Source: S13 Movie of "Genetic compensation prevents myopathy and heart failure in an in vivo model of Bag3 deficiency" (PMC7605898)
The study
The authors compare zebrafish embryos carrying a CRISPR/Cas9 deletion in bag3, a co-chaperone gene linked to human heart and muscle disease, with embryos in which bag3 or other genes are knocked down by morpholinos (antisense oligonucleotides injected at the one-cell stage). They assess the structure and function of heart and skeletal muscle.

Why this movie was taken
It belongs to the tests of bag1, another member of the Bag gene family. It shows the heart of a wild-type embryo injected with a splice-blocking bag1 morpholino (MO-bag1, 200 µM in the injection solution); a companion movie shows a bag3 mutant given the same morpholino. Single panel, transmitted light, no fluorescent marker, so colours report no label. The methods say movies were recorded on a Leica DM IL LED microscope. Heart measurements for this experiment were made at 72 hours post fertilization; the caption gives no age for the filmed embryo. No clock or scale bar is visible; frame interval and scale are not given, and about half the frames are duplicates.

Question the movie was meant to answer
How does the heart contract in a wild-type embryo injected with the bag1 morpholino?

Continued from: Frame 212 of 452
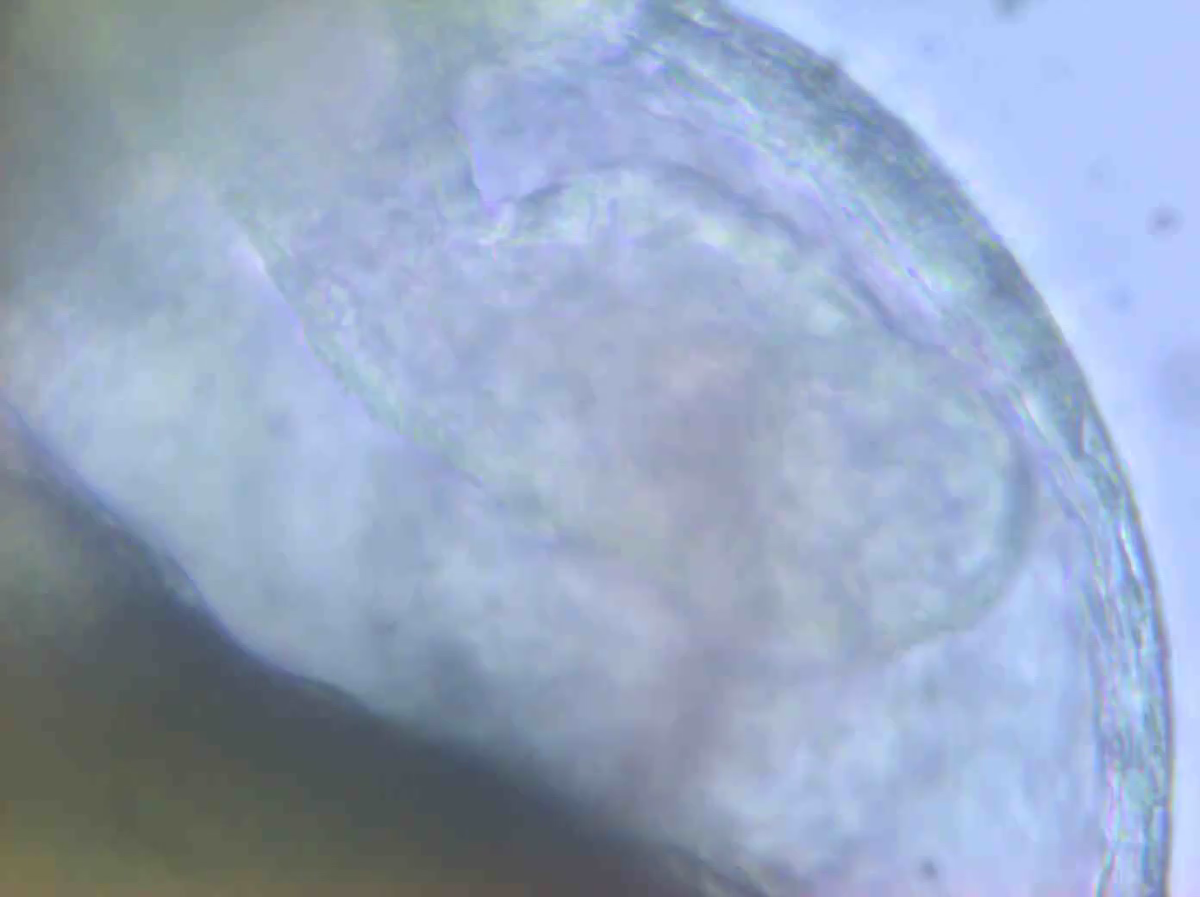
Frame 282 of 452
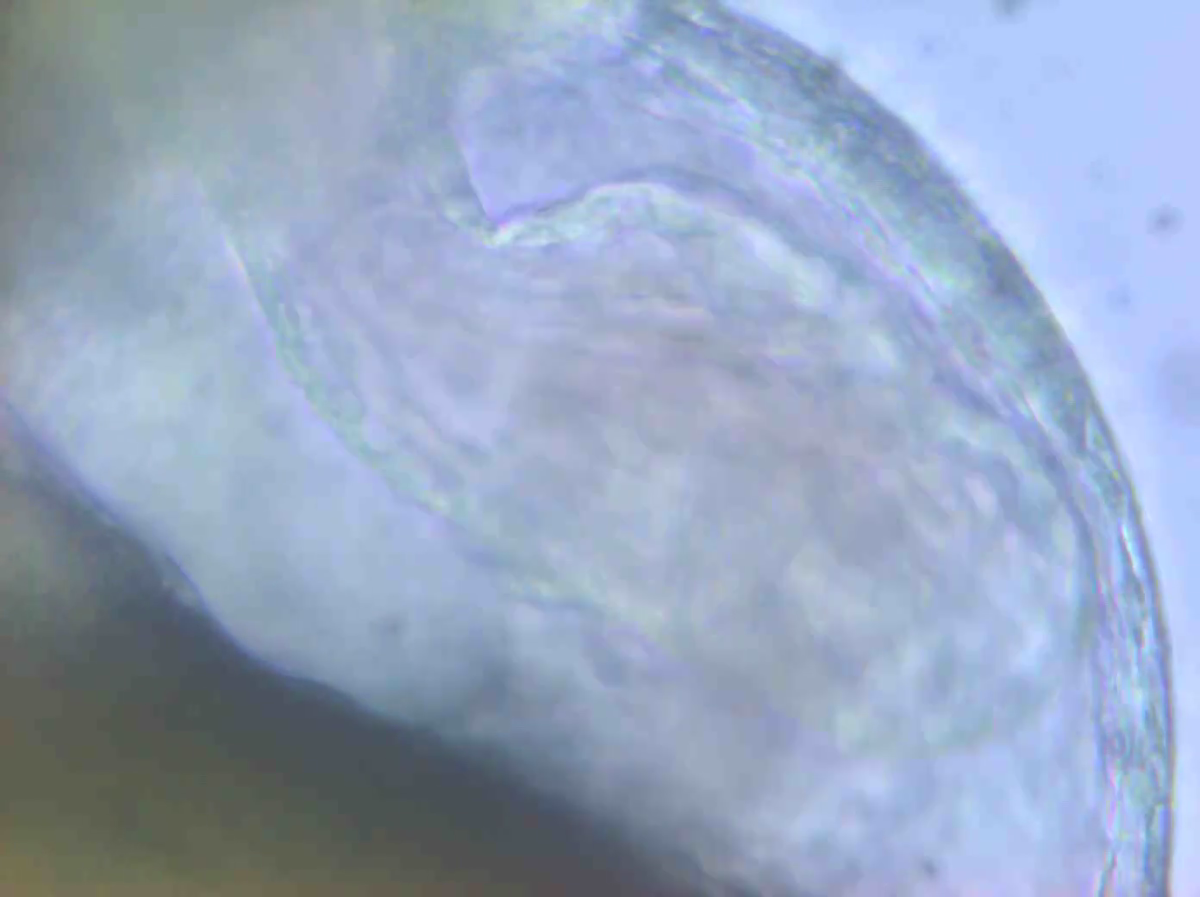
The bag1-morpholino heart keeps its atrium and ventricle alternating, and a whole beat shows the order. The ventricle shortens from frame 243 to 263 as its apex draws inward, while the reddish pool behind it spreads toward the yolk. By frame 272 that blood has gathered into a compact mass inside a broad, blurred ring, probably the atrial wall closing around it or the ventricle starting to expand. At frame 277 the mass is gone and the ventricle is at its widest. Its blood cells are still resolved in the apex but already drawn into streaks at the base, so atrial contraction has probably completed filling between these images and ejection is starting near the outlet. By frame 282 the apex cells are smeared too and the apex is retreating.

The dome beside the notch is already present at frames 263 and 267, before the reddish mass compacts, which again argues against the contracting atrium displacing it.

Early ejection recurs at frames 243 and 282, matching the roughly 39-frame spacing of earlier end-systolic shapes. No dropped beat or obvious weakening is evident, though rate and normality remain untested.

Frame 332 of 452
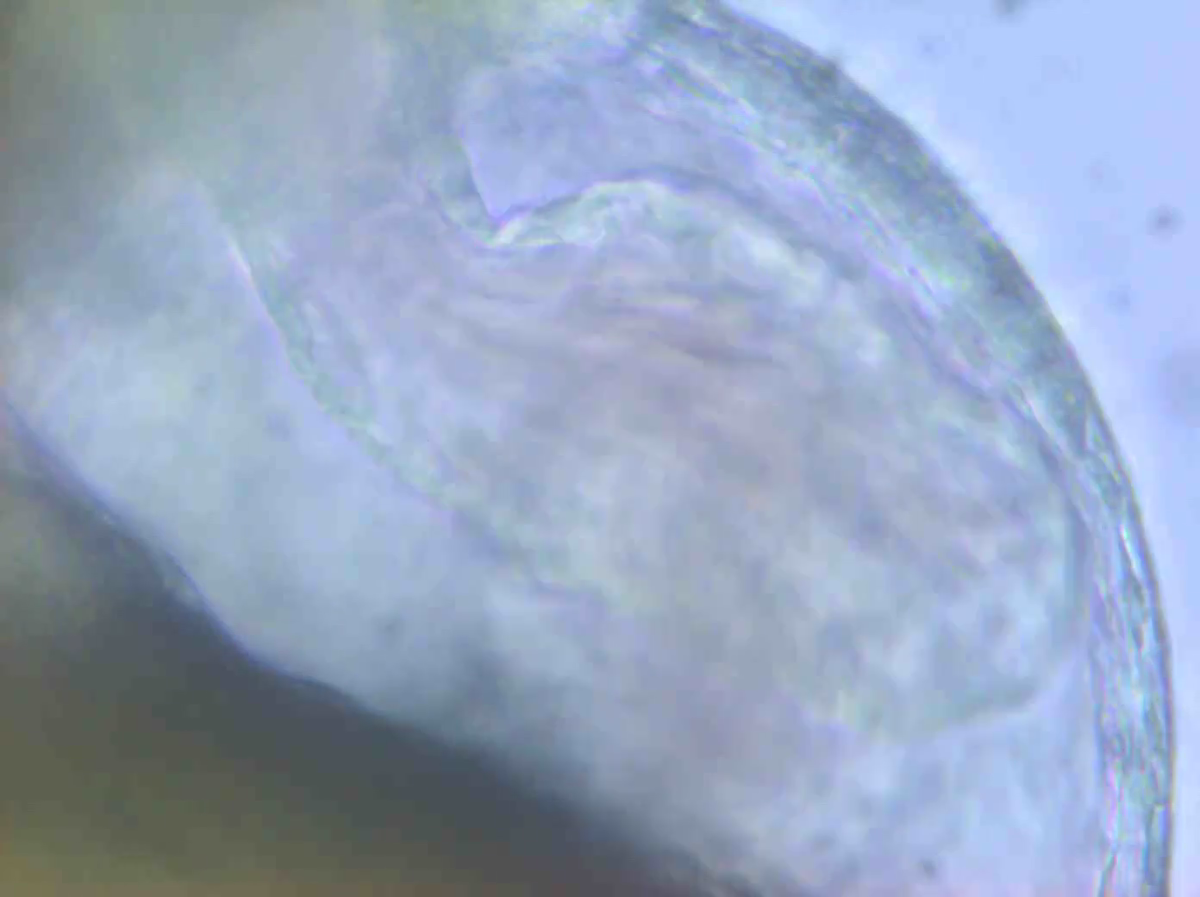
The bag1-morpholino heart completes another ventricular contraction and refilling, then starts the next ejection, with no visible loss of wall movement. The apex draws inward through frame 299, and by frame 307 the chamber is narrow with a low dome just emerging beside the notch; the dome is full at frame 309, while reddish blood extends past the ventricle toward the yolk, probably in the filling atrium.

At frame 315 the ventricle is broad and blood cells are sharp at its base and along the outer side of its apex. The yolk-side part of the apex looks poorer in cells, so inflow may follow the outer wall, although focus could hide cells there. By frame 324 cells near the base form long streaks while the apex is still wide, and by frame 332 the apex has retreated, again fitting blood accelerating near the outlet first.

The apex at frame 324 is less retracted than at frame 282, about one beat earlier. Only six or seven distinct images sample each beat, so successive beats are caught at slightly different phases; this difference is within that sampling and is not slowing.

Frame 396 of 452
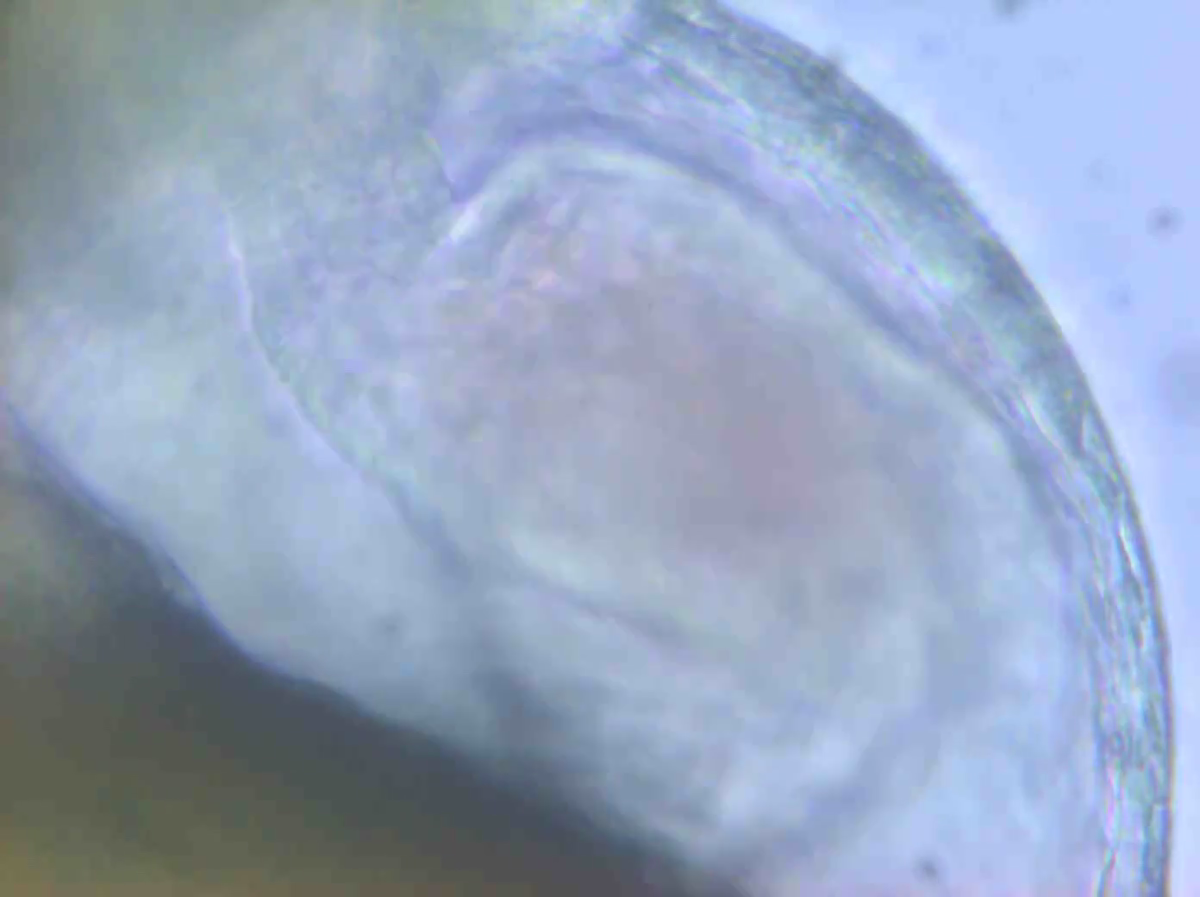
The bag1-morpholino heart is still beating in the same order, and this cycle ends as the ventricle begins to refill. The contraction under way at frame 332 reaches its narrow, domed end-systolic shape by frame 347. Blood cells crowd the base at frame 357 and reach the outer side of the apex by frame 362, when the chamber is widest. The yolk-side lumen stays paler, so the inflow path I suggested at frame 332 recurs, though focus could still hide cells. By frame 367 ejection streaks the cells, and through frame 386 the apex retracts while reddish blood spreads toward the yolk, probably into the atrium.

At frames 391 and 396, one image repeated, that blood lies within the chamber and a broader, blurred outline replaces the small, sharp apex. This favours ventricular expansion during atrial emptying over my frame 282 alternative of an atrial wall closing. The wall beside the notch is by then a smooth arc near the body wall, as in the refilling at frame 26. Reddish blood and a few cells lie beneath it, so the base is filling, but no dome is present and this does not explain the dome. The sharpest end-systolic shape of this beat probably fell between images.

Similar early ejection at frames 324 and 367 shows no obvious rhythm failure.

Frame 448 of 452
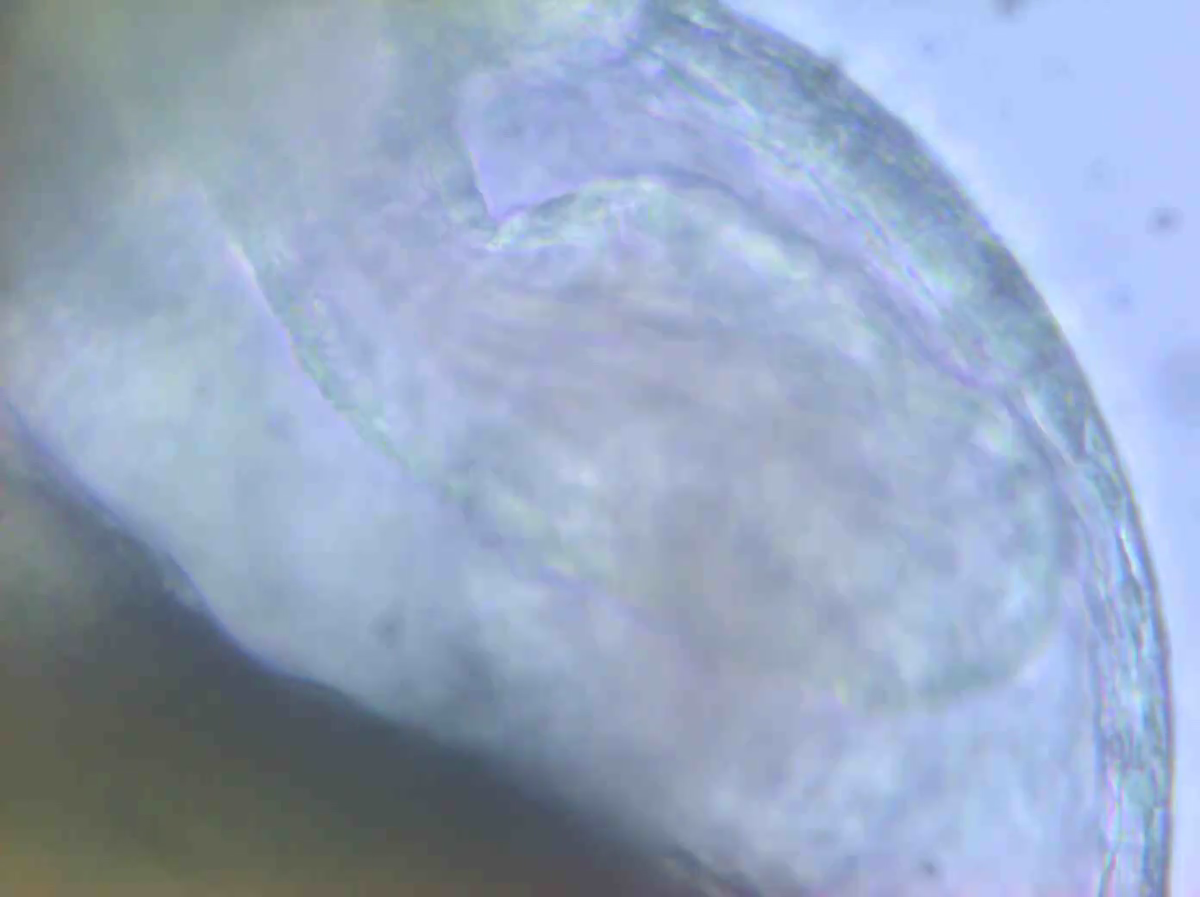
The bag1-morpholino heart runs through one more full beat and is ejecting again as the movie nears its end, with atrium and ventricle still alternating. At frame 409 blood already streaks at the ventricular base while the apex is wide; the apex then retracts through frame 424 as reddish blood reaches toward the yolk, probably into the atrium. By frame 429 that yolk-side patch has cleared and the blood is compact behind a ventricle whose apex is still small. The atrium therefore probably starts contracting before the ventricle visibly expands, with the blurred outline of frame 396 coming slightly later.

At frame 438 resolved blood cells crowd the refilled base and follow the outer side of the apex; they streak at frame 443, and the apex is retracting at frame 448.

Contraction thus remains coordinated to the end, without obvious dropped beats. This fits Bag1 being dispensable for basic pumping while bag3 is intact, but residual Bag1 or subtle weakness cannot be excluded without knockdown data, controls and a timebase.

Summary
The bag1-morpholino heart runs a sustained two-chamber cycle, with blood probably passing from an out-of-focus atrium beside the yolk into the sharply outlined ventricle. Frame 1, with its streaked cells, is probably early ejection. The ventricular myocardium then shortens, the apex retracts (frames 91, 212, 448), and reddish blood collects behind it as the atrium probably fills. At end-systole the base forms a dome (frames 19, 65, 104). The atrial blood compacts, sometimes before the ventricle visibly expands (frames 65, 429), and disappears as it refills (frames 26 to 33, 315, 435). Blood cells sharpen at end-diastole (frames 33, 153, 193, 315), then streak as the next ejection starts. From base to apex the ventricle shortens by roughly a sixth to a fifth in the beats compared.

Redness in the ventricular base and beside the yolk rises and falls in opposite phase (correlation about -0.9), as expected if blood alternates between two chambers. The 452 frames hold only 71 distinct images, each shown for six or seven frames. One beat spans about 6.3 images, or 40 frames. About 11 cycles fit this period, with a scatter of about 5% of a beat and never more than about 11%, less than one image. Apparent pauses and uneven intervals are therefore sampling. Without a timebase, frames cannot be converted to beats per minute.

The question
The wild-type heart injected with the bag1 morpholino contracts repeatedly and in order: the ventricle shortens, relaxes and refills in every cycle, alternating with probable atrial filling and emptying. Frames 33 to 71 show one full cycle, frames 243 to 282 show the alternation, and frames 409 to 448 show it persisting to the end. The rhythm is even within the sampling, with no dropped beats and no visible loss of wall movement.

The movie answers the question clearly for qualitative beating, but only partly for function. It gives no rate or calibrated ejection, there is no uninjected wild-type heart movie to compare with, and it does not show how far Bag1 fell. In the companion movie a bag3 mutant given the same morpholino also beats periodically, at about 5.6 images per beat, but its different view prevents a comparison of strength. The movie fits Bag1 being dispensable for basic pumping while bag3 is intact, but cannot prove it.

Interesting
1. Blood streaks at the ventricular base while cells in the wide apex are still resolved (frames 115, 199, 277, 324, 409). Blood may accelerate first near the outlet, or late atrial inflow may stir it. I am fairly sure of the pattern but not of flow direction. High-speed blood-cell tracking with calcium imaging would separate these.

2. The base beside the notch bulges at end-systole while the apex is small (frames 19, 65, 143, 263). Late ejection pressure, heart twist or early basal relaxation could cause this. The dome forms before the blood beside the yolk withdraws (frames 61, 263), so atrial contraction is an unlikely cause. The fine grain that appears beyond the notch with each dome repeats the same pattern beat after beat, so it is probably contracted myocardium or outflow wall, not blood. The shape is certain and the cause is not. Light-sheet imaging of labelled myocardium, with and without the morpholino, could measure regional strain.

3. During refilling, blood cells follow the outer side of the apex while the yolk-side lumen stays paler (frames 315, 362, 438). Inflow may be asymmetric, giving uneven shear on the endocardium, but focus could hide cells, so my confidence is low. Volumetric imaging of labelled erythrocytes, alongside a reporter for klf2a, which responds to reversing flow in the zebrafish heart (PMC2773122), would test it.

